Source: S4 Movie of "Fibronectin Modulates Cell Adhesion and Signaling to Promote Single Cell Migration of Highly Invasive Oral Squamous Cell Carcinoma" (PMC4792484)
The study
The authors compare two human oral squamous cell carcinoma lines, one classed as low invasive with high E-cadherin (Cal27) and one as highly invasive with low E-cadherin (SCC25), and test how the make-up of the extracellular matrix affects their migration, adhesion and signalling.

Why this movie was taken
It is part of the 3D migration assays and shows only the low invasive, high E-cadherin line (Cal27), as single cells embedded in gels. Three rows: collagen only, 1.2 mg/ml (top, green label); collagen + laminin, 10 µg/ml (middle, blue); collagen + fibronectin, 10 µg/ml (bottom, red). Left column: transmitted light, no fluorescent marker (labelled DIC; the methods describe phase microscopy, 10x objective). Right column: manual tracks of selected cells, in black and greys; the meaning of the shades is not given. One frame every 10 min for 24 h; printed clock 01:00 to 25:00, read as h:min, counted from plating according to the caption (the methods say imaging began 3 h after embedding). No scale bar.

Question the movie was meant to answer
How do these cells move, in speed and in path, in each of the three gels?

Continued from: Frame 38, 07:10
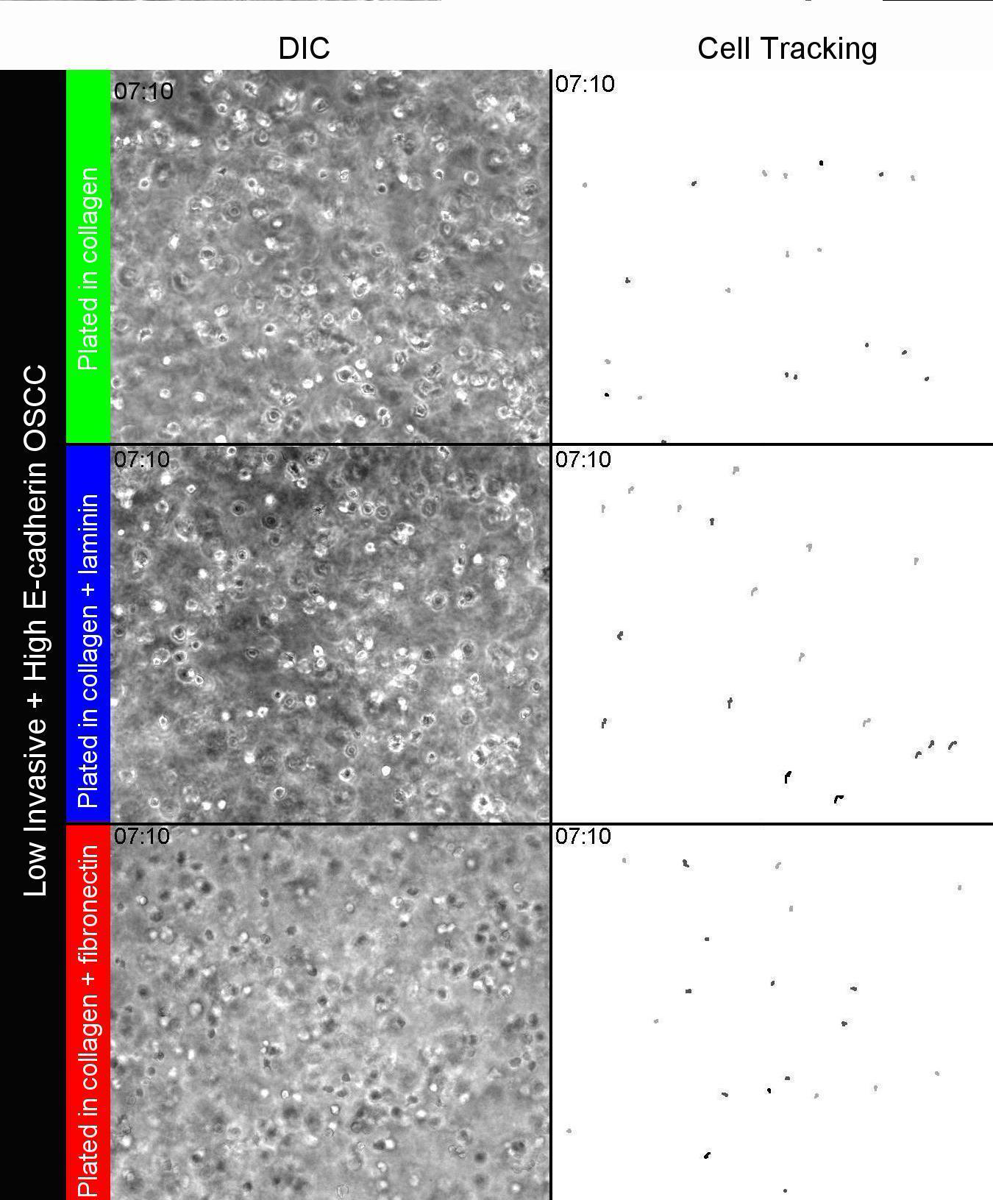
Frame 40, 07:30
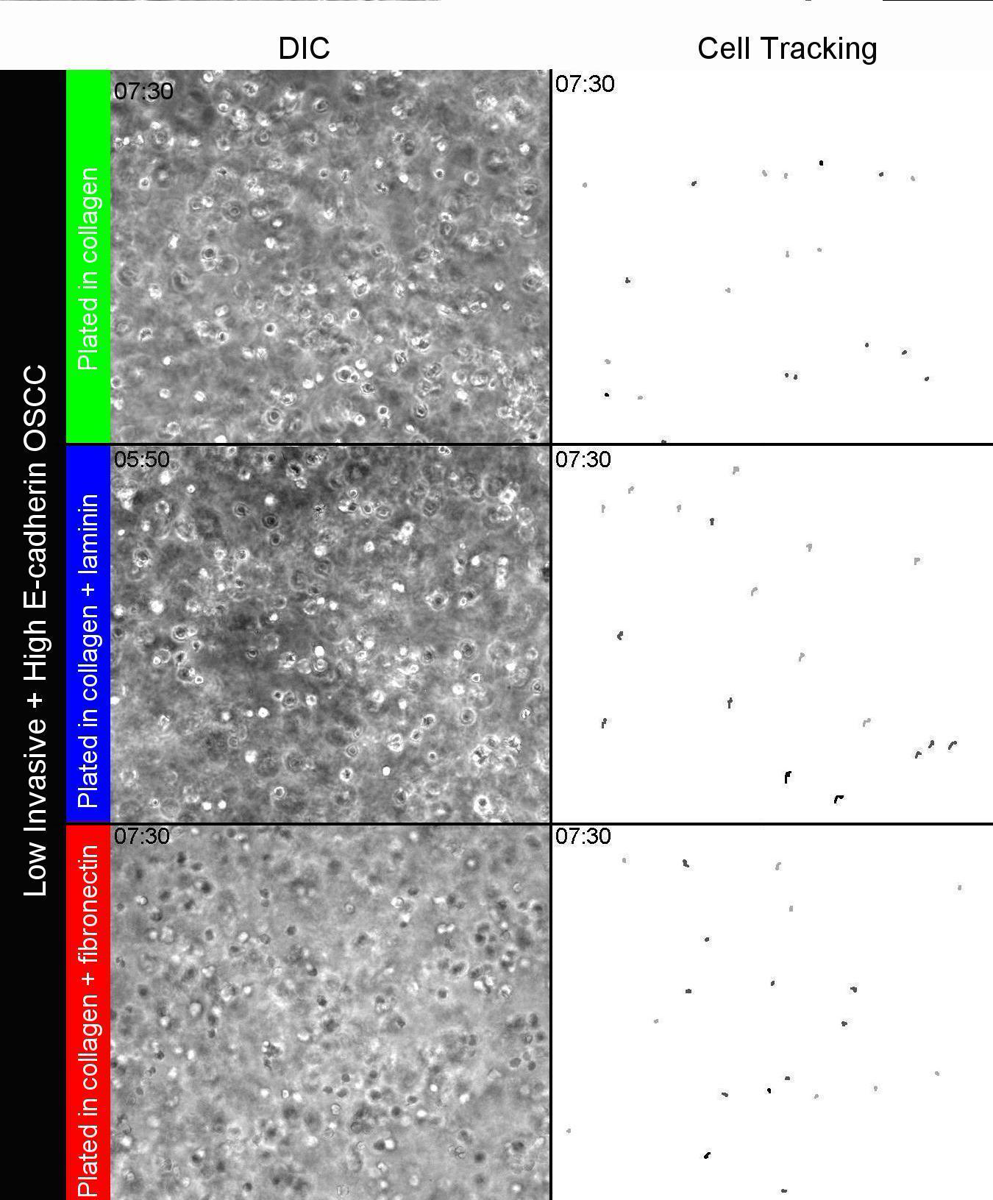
Cal27 cells still do not migrate in collagen or fibronectin over these twenty minutes: they stay rounded beside the same neighbours, and their tracks barely lengthen. Tracks in laminin are equally static, so none of the gels has yet prompted a stable front and rear.

The laminin cells' apparent change in shape is not a new response, because that transmitted-light panel is stamped 05:50 and repeats the image already shown at that time. It offers a useful comparison: laminin cells held nearly the same positions from 05:50 to 07:10, which supports a quiet matrix. The group near one edge was already rough-edged at 05:50 and did not clearly enlarge; only the arrangement of its fine projections and bright rims differs at 07:10. Its cells are therefore probably extending and withdrawing short protrusions on the spot. Such surface activity shows that the cortex may be active, but not that the cells gain enough directed traction to travel.

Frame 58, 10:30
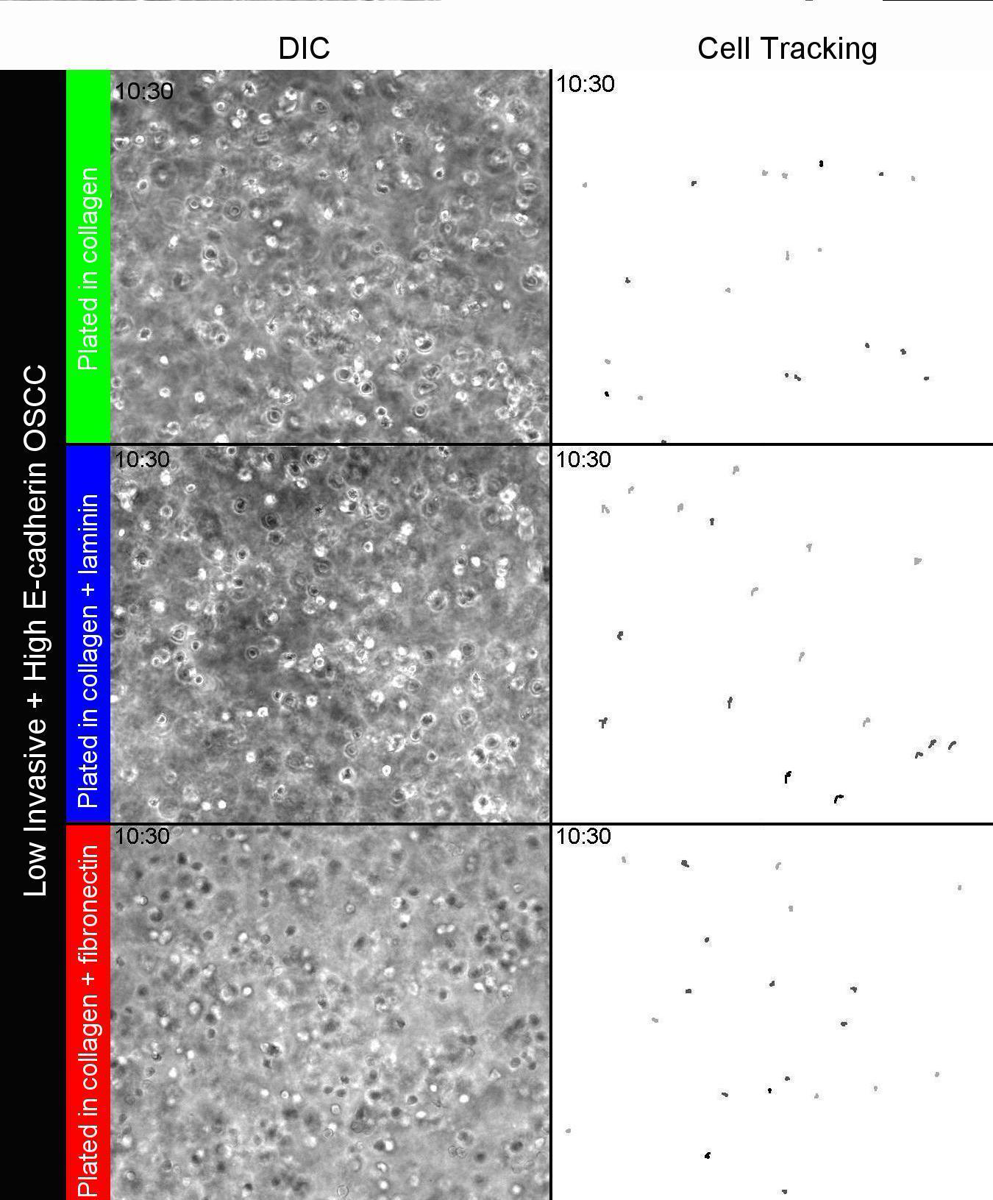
Cal27 cells remain confined to their starting places in all three gels for three more hours, with most still rounded beside the same neighbours. Any force they exert on the matrix is not becoming sustained travel.

In collagen, the two bodies that formed at 03:00 stop looking separate and draw into one nearly round outline. Daughters pressing together through cell contacts would do this, which high E-cadherin should favour; one lying behind the other is an alternative.

Small additions appear in a few tracks in every gel, most in laminin, where several thicken or gain a sideways nub. The surrounding laminin cells hardly shift, and the additions do not share one direction, so rocking in place or tracking error explains them better than gel movement.

The laminin images are back in sequence, and the rough-edged group near one edge is still anchored there. More than nine hours into the recording, simple delay after embedding looks still less likely as the whole explanation. Lack of stable polarity or limited matrix opening remains plausible, and neither laminin nor fibronectin visibly relieves it.

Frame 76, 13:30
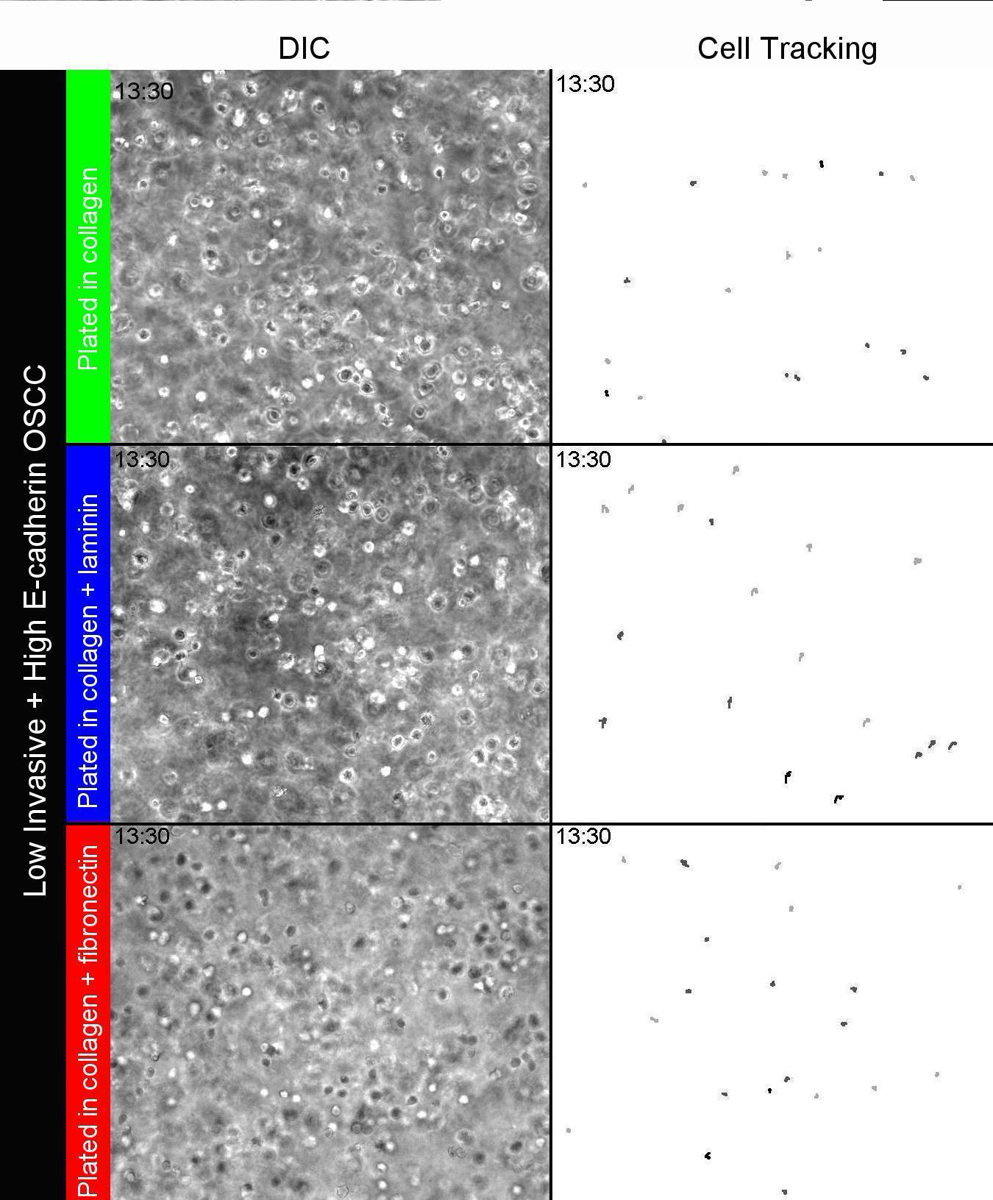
Cal27 cells still do not migrate over these three hours in any of the three gels. Most stay rounded beside the same neighbours, and tracks gain at most a small fraction of a cell diameter, as in one collagen cell and one fibronectin cell, with no sustained direction. The small laminin additions noted at 10:30 have not grown into paths, which favours local wobbling or tracking error over the start of crawling. The rough-edged laminin group near the edge also stays put, so whatever its surface is doing, it is not spreading outward as a strand or releasing cells.

More than twelve hours in, laminin and fibronectin have had ample time to engage integrins, yet the cells still appear to lack a stable front. They may be viable but unpolarised or confined by the network. Some of the compact, unchanging cells could instead be damaged or dying, since the movie has no viability marker; immobility alone therefore does not measure how strongly the matrix restrains healthy cells.

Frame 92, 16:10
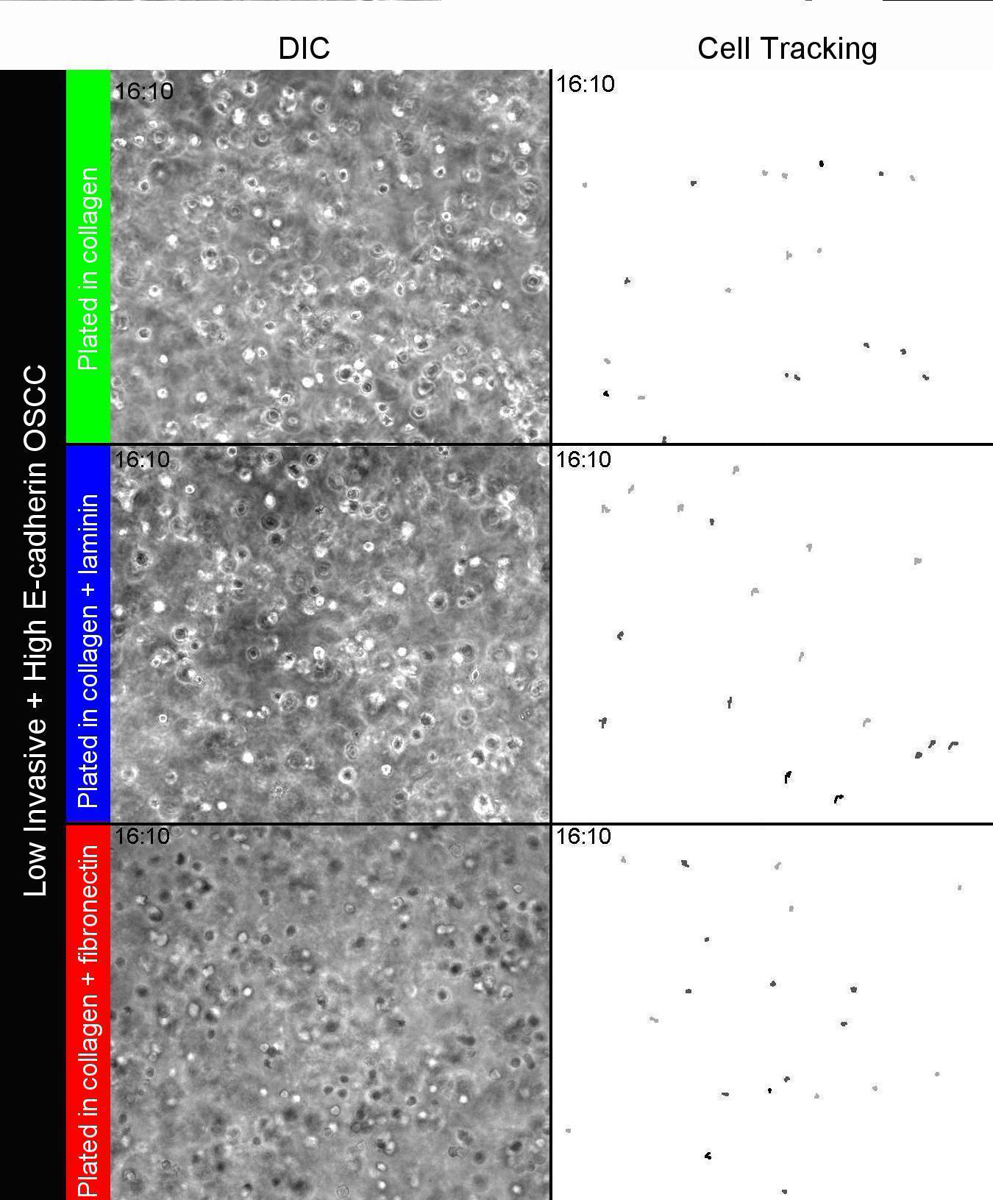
Cal27 cells that already lie side by side draw closer, while none travels away. In fibronectin, a round cell next to the compact clump formed earlier comes into broad contact with it late in this interval, and the gap between them closes. In laminin, a bright body and a smaller ringed one stacked beside it also touch along a narrow waist. Tightening of cell contacts, which E-cadherin drives during aggregation in other epithelial lines (PMC6361217), is a reasonable guess; engulfment of a dying cell or overlap in depth cannot be excluded.

All other cells keep their places over these two hours and forty minutes. Track additions in collagen and fibronectin are no larger than tracking error, and laminin tracks are essentially unchanged, so that matrix stays quiet and its bends still mainly record the early shift. In laminin, the rough-edged group near the edge stays anchored, although its outline and brightness vary.

Local contraction and adhesion are enough to bring touching cells together. Travel would also need a lasting front, grip on fibres and room to pass, and these cells still show no sign of combining them, fifteen hours into the recording.

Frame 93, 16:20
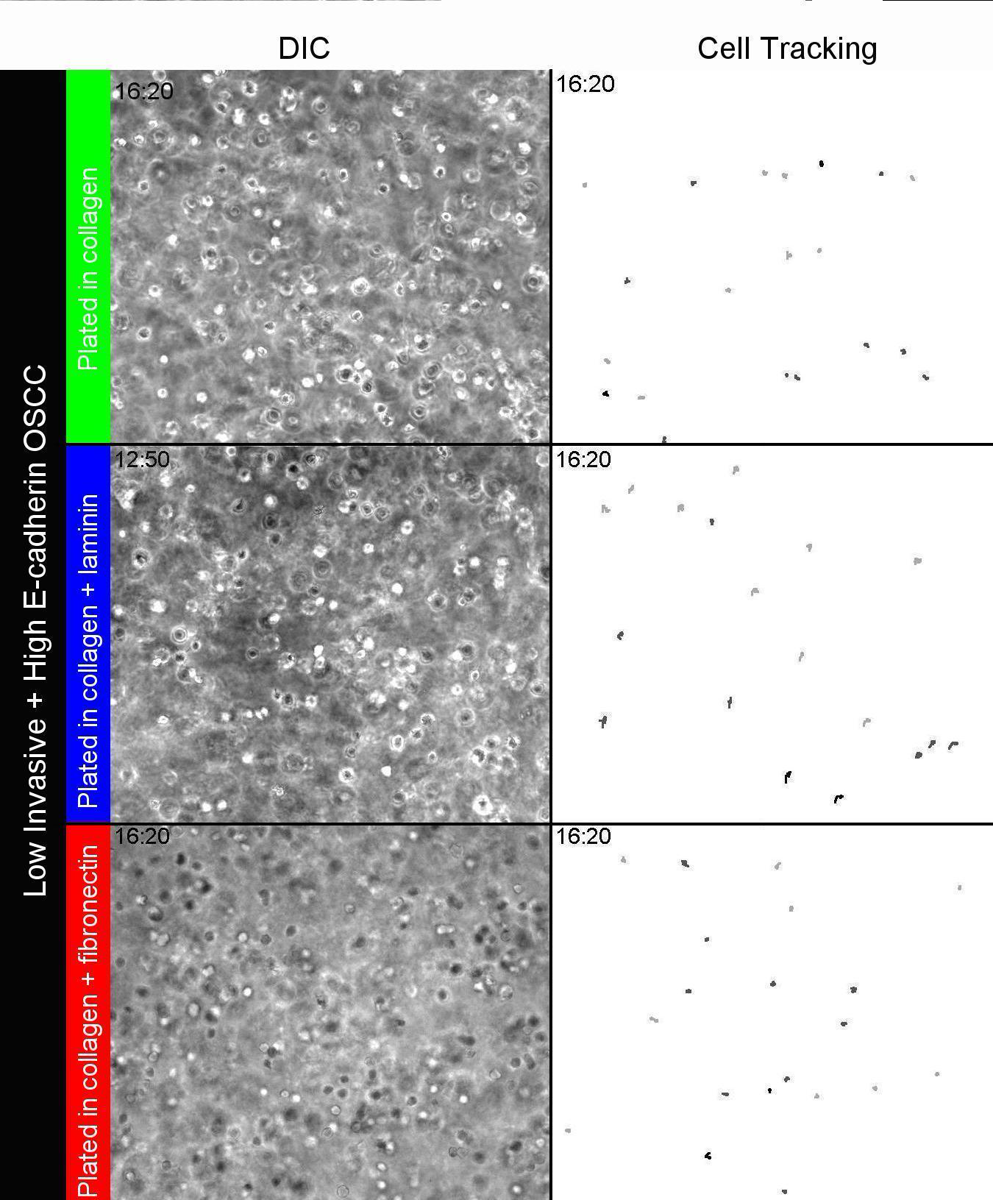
Cal27 cells stay rounded and in place in collagen and fibronectin over these ten minutes. No track visibly lengthens in any gel, so there is still no sign of a stable front pulling a cell through the fibres.

The laminin image is stamped 12:50, so its altered cells are not a sudden response. If the stamp is right, comparing it with 16:10 shows that laminin cells kept almost the same positions and neighbours for over three hours, including the rough-edged group near the edge. Both matrix and cell bodies were therefore nearly still.

Within that time, a couple of compact, uniformly bright bodies came to show a darker centre with an irregular rim, without moving away. Nearby cells look similarly sharp in both images, so a focus shift of the whole field is a weaker explanation. Local cortical activity, a change in cell volume or early damage are possible, as is rolling or a slight depth change of the individual cell. None of these requires the directed traction that migration needs.

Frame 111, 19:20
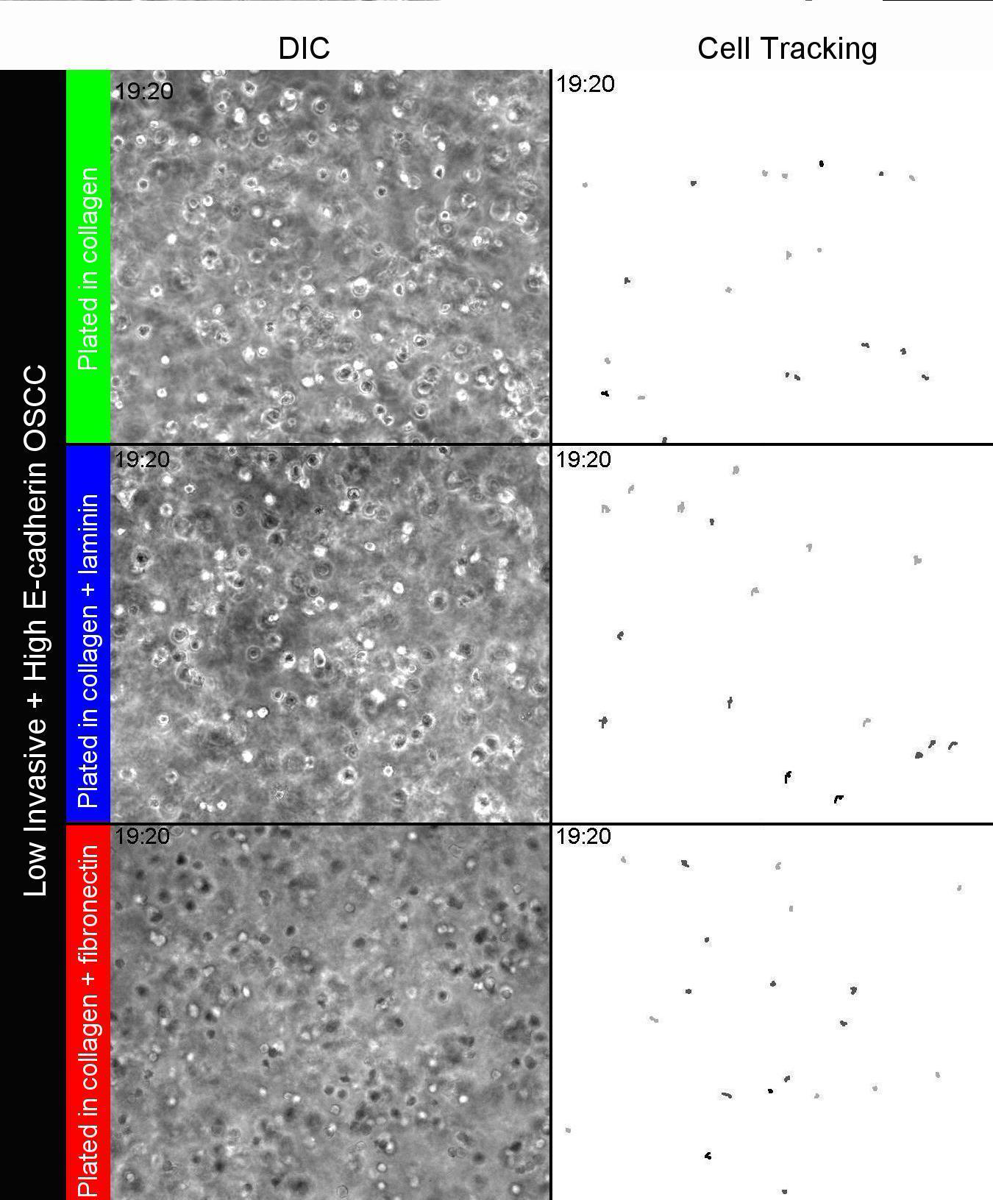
Cal27 neighbours merge into compact bodies while single cells stay put. In laminin, the stacked pair loses its narrow waist and by about 18:00 shows one elongated outline with a bright rim and dark centre. In fibronectin, the clump and the cell that joined it become one body, and a tracked small round cell closes the short gap to a bright neighbour until they touch. Tightening of cadherin contacts would explain all three, though fusion, engulfment or one cell slipping behind another would look alike without a membrane marker.

Elsewhere the cells remain confined to their starting places for these three hours. A few tracks gain a nub, each a small fraction of a cell diameter, and these steps do not build into a path. Any path speed computed from them would overstate real travel. One laminin track ends at 18:30, in a crowded cluster whose outlines have become hard to separate; no cell is seen leaving it, so tracking probably stopped.

The laminin image is back in step with the clock, so it shows six and a half hours of change since the 12:50 image. Cell spacing is otherwise almost preserved, and the rough-edged group near the edge has sent out no strand. Eighteen hours in, neither added ligand has visibly released the cells.

